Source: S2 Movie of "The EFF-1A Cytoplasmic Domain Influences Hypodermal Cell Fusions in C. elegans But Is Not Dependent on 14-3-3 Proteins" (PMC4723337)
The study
EFF-1 is a membrane protein needed for most cell fusions in the worm. The authors test what its cytoplasmic tail does, and whether 14-3-3 proteins, which bind phosphorylated motifs and are predicted to bind this tail, regulate EFF-1 in the hypodermis (epidermis).

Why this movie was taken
It follows a mutant EFF-1 in a living embryo. Three serines in the two predicted 14-3-3-binding sites are changed to alanine, so they cannot be phosphorylated: EFF-1(S632/634/654A)::GFP, expressed from a transgene (strain FC254). The grey signal is GFP fluorescence, reporting the mutant protein. Single panel, ventral surface of one embryo, anterior up. Widefield fluorescence; each frame is a maximum projection of four optical sections 1 µm apart. One time point every 2.5 min, 15 time points; the printed clock runs from 0 to 35 min. The arrow marks the contact between a pair of ventral hypodermal cells programmed to fuse. Scale bar 10 µm.

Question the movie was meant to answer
Where is the mutant EFF-1::GFP in the ventral hypodermis, and does its distribution or brightness change over time?

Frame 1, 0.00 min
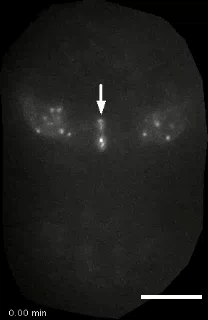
The ventral hypodermis is an epithelium whose left and right cells spread around the embryo, meet at the ventral midline, and in some cases fuse into syncytia. In *C. elegans*, fusion of most such pairs requires EFF-1, a transmembrane fusogen structurally related to class II viral fusion proteins. It acts homotypically, so both partners must display it where their membranes touch. Other work finds much EFF-1 in internal vesicles, including early endosomes, and only transiently at fusing contacts, so trafficking probably limits where cells fuse. If 14-3-3 binding to the phosphorylated tail controls that trafficking, removing three serines in its predicted sites should alter where EFF-1 sits or how long it stays.

At this first time point the mutant protein already reaches the contact between the two partners: it lines about 5 µm of the midline junction, unevenly, with its brightest accumulation at the posterior end. The two cells also hold it in discrete puncta and a faint haze in their lateral regions, probably cell bodies with endosomal or secretory vesicles. The rough left-right symmetry fits expression in both partners, while the rest of the embryo is nearly dark. Phosphorylation of these serines is therefore not essential for reaching the contact. GFP alone cannot show whether the membranes have fused.

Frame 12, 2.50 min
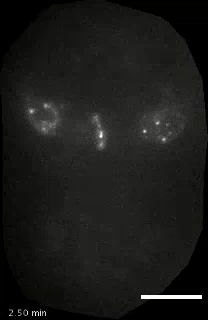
Both partners keep mutant EFF-1 at their shared contact while its distribution along the junction and among internal compartments shifts. The junctional protein now forms a more continuous line, nearly 6 µm long, and its anterior half leans toward one partner. The brightest cluster sits just anterior to the posterior tip, so EFF-1 remains unevenly concentrated. Local clustering, delivery or removal could each explain this, as could slight bending of the contact as the epidermis moves.

In the cell on the left, puncta and haze now surround a dark oval about 3 µm across, probably the nucleus, placing this pool in the perinuclear cytoplasm, perhaps in ER, Golgi or endosomes. Its puncta have rearranged too much to follow individually, and a small change in the depth captured could contribute. The opposite cell keeps three bright puncta in similar positions, so not all of these compartments are highly mobile. There is no clear transfer of puncta to the junction, and no clear loss of junctional EFF-1.

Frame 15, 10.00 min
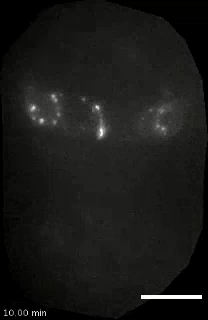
Mutant EFF-1 stays at the contact for the whole interval but is redistributed within it. Two neighbouring posterior accumulations become one bright cluster by 7.5 min, and by 10 min a second cluster stands out at the anterior end, joined to the first by a thinner line. The stretch stays about 6 µm long, so the fusogen is probably concentrating through lateral clustering or local delivery and removal. Contact and cell bodies both sit roughly 1.5 µm more anterior, so tissue or embryo movement explains that shift.

The left partner now has distinct puncta ringing its nucleus. From 7.5 min, small puncta also appear between this cell body and the contact, and one remains near the contact's anterior end at 10 min. They are probably vesicles, but their sparse positions cannot distinguish delivery from endocytosis. The right partner's three bright puncta have dispersed or rearranged, weakening my suggestion that they were stable. Without phosphorylation of these serines, EFF-1 still traffics dynamically.

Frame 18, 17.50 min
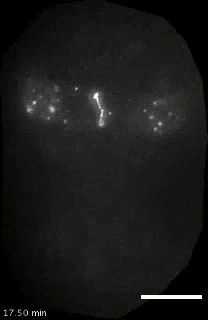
Mutant EFF-1 now fills the contact more evenly, and more of it is there. The two end clusters of 10 min give way by 12.5 to 15 min to a thin, beaded line along nearly the whole junction, so they were a passing arrangement rather than the start of lasting concentration, as I had suggested. By 17.5 min protein gathers again at the anterior end. The labelled path lengthens from about 6 to 6.5 to 7 µm, and its summed signal rises by about a third, mostly between 12.5 and 15 min, while the haze of the cell bodies changes little. Net delivery or reduced removal would explain that; sharper focus exaggerates the thinness and continuity. With no lasting gap, a substantial membrane partition probably persists, although small fusion pores would escape detection.

In the left partner, the perinuclear ring breaks into scattered puncta and haze after 12.5 min, partly perhaps through a depth change. One punctum between this cell body and the contact's anterior end barely moves from 12.5 to 17.5 min. Another lies nearer the posterior end at 15 min, and at 17.5 min one sits about 2 µm closer to the cell body; whether it is the same vesicle is unclear. One also appears just inside the right partner. None shows net delivery or retrieval. The contact drifts about 2 µm anteriorly.

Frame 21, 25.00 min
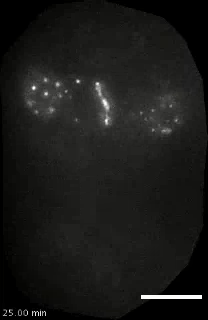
The partners keep mutant EFF-1 at a contact that goes on lengthening. Its labelled stretch grows from about 6.5 to 7.5 µm by 20 min, then more slowly to nearly 8 µm. The posterior end barely moves along the body axis while the anterior end extends by about 1.5 µm, so this is not just the whole-contact drift seen earlier. Signal per unit length stays about the same, so the total rises by about a fifth by 20 min and then holds: the line gains protein as it grows rather than thinning out the same amount. The junction may be lengthening as the epidermis moves, or EFF-1 may be filling more of an existing contact; a change in tilt could add to it. If fusion were removing this membrane, I would expect shortening or a lasting gap, and neither appears.

Along the junction, the anterior cluster spreads into a beaded line by 20 min, and by 25 min EFF-1 is densest near the middle and toward the posterior tip, so clustering sites remain temporary. Both cell bodies keep rearranging their puncta. One punctum in the left partner stays about 3 µm from the contact's anterior end, probably a vesicle carried with the tissue. The punctum beside the contact in the right partner is gone by 20 min, its fate unresolved.

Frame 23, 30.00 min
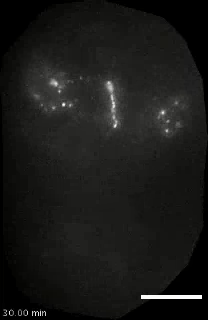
The partners still hold mutant EFF-1 along an unbroken contact, which straightens and stays about 8 µm long, with little change in its total signal. Recruitment and removal may now be near balance. Its anterior end moves about 2 µm toward the right partner and its posterior end slightly less. Both cell bodies shift the same way by about 1 µm, so tissue movement or slight embryo rotation explains much of this; the rest may be the contact itself shifting or straightening between the cells. The central accumulation disperses by 27.5 min as EFF-1 becomes densest in the anterior quarter. By 30 min a finely beaded line grades from this anterior end toward a small bright spot at the posterior tip. The persisting line gives no sign that the membrane between the cells is being removed.

In the left partner, puncta scattered across the cell body at 25 min now flank a dark centre, probably the nucleus, and several give way to one bright anterior patch by 30 min. Endosome clustering or fusion could do this, as could a depth change. The punctum I called a carried vesicle fades sharply by 27.5 min without approaching the contact, so it shows no delivery.

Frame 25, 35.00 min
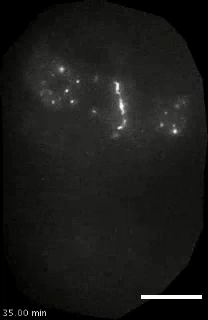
Mutant EFF-1 remains at the contact to the end of the movie, but its arrangement there changes again. At 32.5 min it forms a nearly continuous, gently curved line; by 35 min it gathers into anterior, middle and posterior segments joined by dimmer stretches, and the posterior tip hooks toward the left partner. The labelled path is now 8.5 to 9 µm long and its summed signal is steady, so lateral clustering, local trafficking or bending of the junction explains this better than wholesale membrane removal. The dimmer stretches could mark early openings, but one time point cannot show that. From 32.5 min a faint patch also lies about 1 µm beyond the posterior tip, perhaps more of the junction slightly out of focus or a separate vesicle.

The left partner's bright anterior patch has become a smaller spot among discrete puncta, and a new punctum lies nearly 5 µm from the contact, its direction of travel unknown. Over 35 min, the unphosphorylatable fusogen stays both junctional and vesicular. Its junctional signal about doubles by 20 min, outpacing the cell bodies, and then holds with no sustained loss. Whether phosphorylation changes these dynamics requires comparison with wild-type EFF-1.

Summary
EFF-1 fuses cells when both partners display it on touching membranes, so its supply to the contact, and its removal from there, probably limit fusion. In this embryo, one left-right pair of ventral hypodermal cells holds the mutant protein in two pools: along the midline contact, and in puncta, probably vesicles, within both cell bodies. Both pools are present at 0 min and at 35 min.

The junctional pool grows. Its summed signal about doubles by 20 min and then holds, while the labelled stretch lengthens from 5 to 6 µm in the first 10 min to nearly 8 µm by 25 min and 8.5 to 9 µm at the end. Within it EFF-1 keeps rearranging: it clusters posteriorly at 0 min and at both ends by 10 min, thins into a beaded line by 12.5 to 15 min, and forms three denser segments by 35 min. Tissue or embryo movement carries the contact anteriorly and contributes to its later shift toward the right partner. Puncta around the nuclei also rearrange, without traceable delivery to the contact. Nothing shows wholesale loss of the separating membrane, although small pores would go undetected.

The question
The mutant EFF-1 is at the contact between the fusion-fated partners and in puncta around their nuclei, from 0 to 35 min. Its distribution changes locally: clusters come and go along the contact (0, 10, 17.5, 30 and 35 min), and puncta rearrange. Its junctional brightness rises about twofold between 0 and 20 min, then stays level to 35 min, with no sustained loss. Relative to the cell bodies the gain is smaller and noisier, about one and a half fold. The brightest point sits near the display limit in every frame, so frames may have been scaled separately and absolute amounts are uncertain; focus and projection add to this, and 2.5 min intervals miss fast trafficking. Phosphorylation of these serines is not required to reach or stay at the contact. In other work, endogenous wild-type EFF-1 in embryos is mainly vesicular and perhaps only transient at fusion sites (PMC5612239). The long stay here could therefore reflect the mutation, or simply transgene dose; matched wild-type embryos would decide.

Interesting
1. Detectable surface EFF-1 is largely confined to the shared contact; the partners' other borders show no clear line. In the paper's dorsal movie of the same mutant, the brightest cells also carry a faint outline at their outer edges, so the restriction may be relative. Binding between EFF-1 on both cells might trap it, or delivery may be directed. I am fairly sure of the pattern, not the cause. Expressing it in only one partner, with a junction marker, would test trapping.

2. The contact lengthens while gaining EFF-1, and signal per unit length does not thin out during the main growth. Fusion may be delayed or blocked, leaving protein to accumulate, or EFF-1 may be spreading along existing membrane. The lengthening is fairly certain, its meaning unclear. A junction marker would show whether the contact itself grows, and a photoactivated cytoplasmic protein would reveal mixing between the cells.

3. Junctional clusters are transient. They could be temporary EFF-1 assemblies, sites of exocytosis or endocytosis, or bends in the membrane. The rearrangement is clear, though focus contributes. Faster confocal imaging, photobleaching recovery, and blocking endocytosis with temperature-sensitive dynamin could separate these.

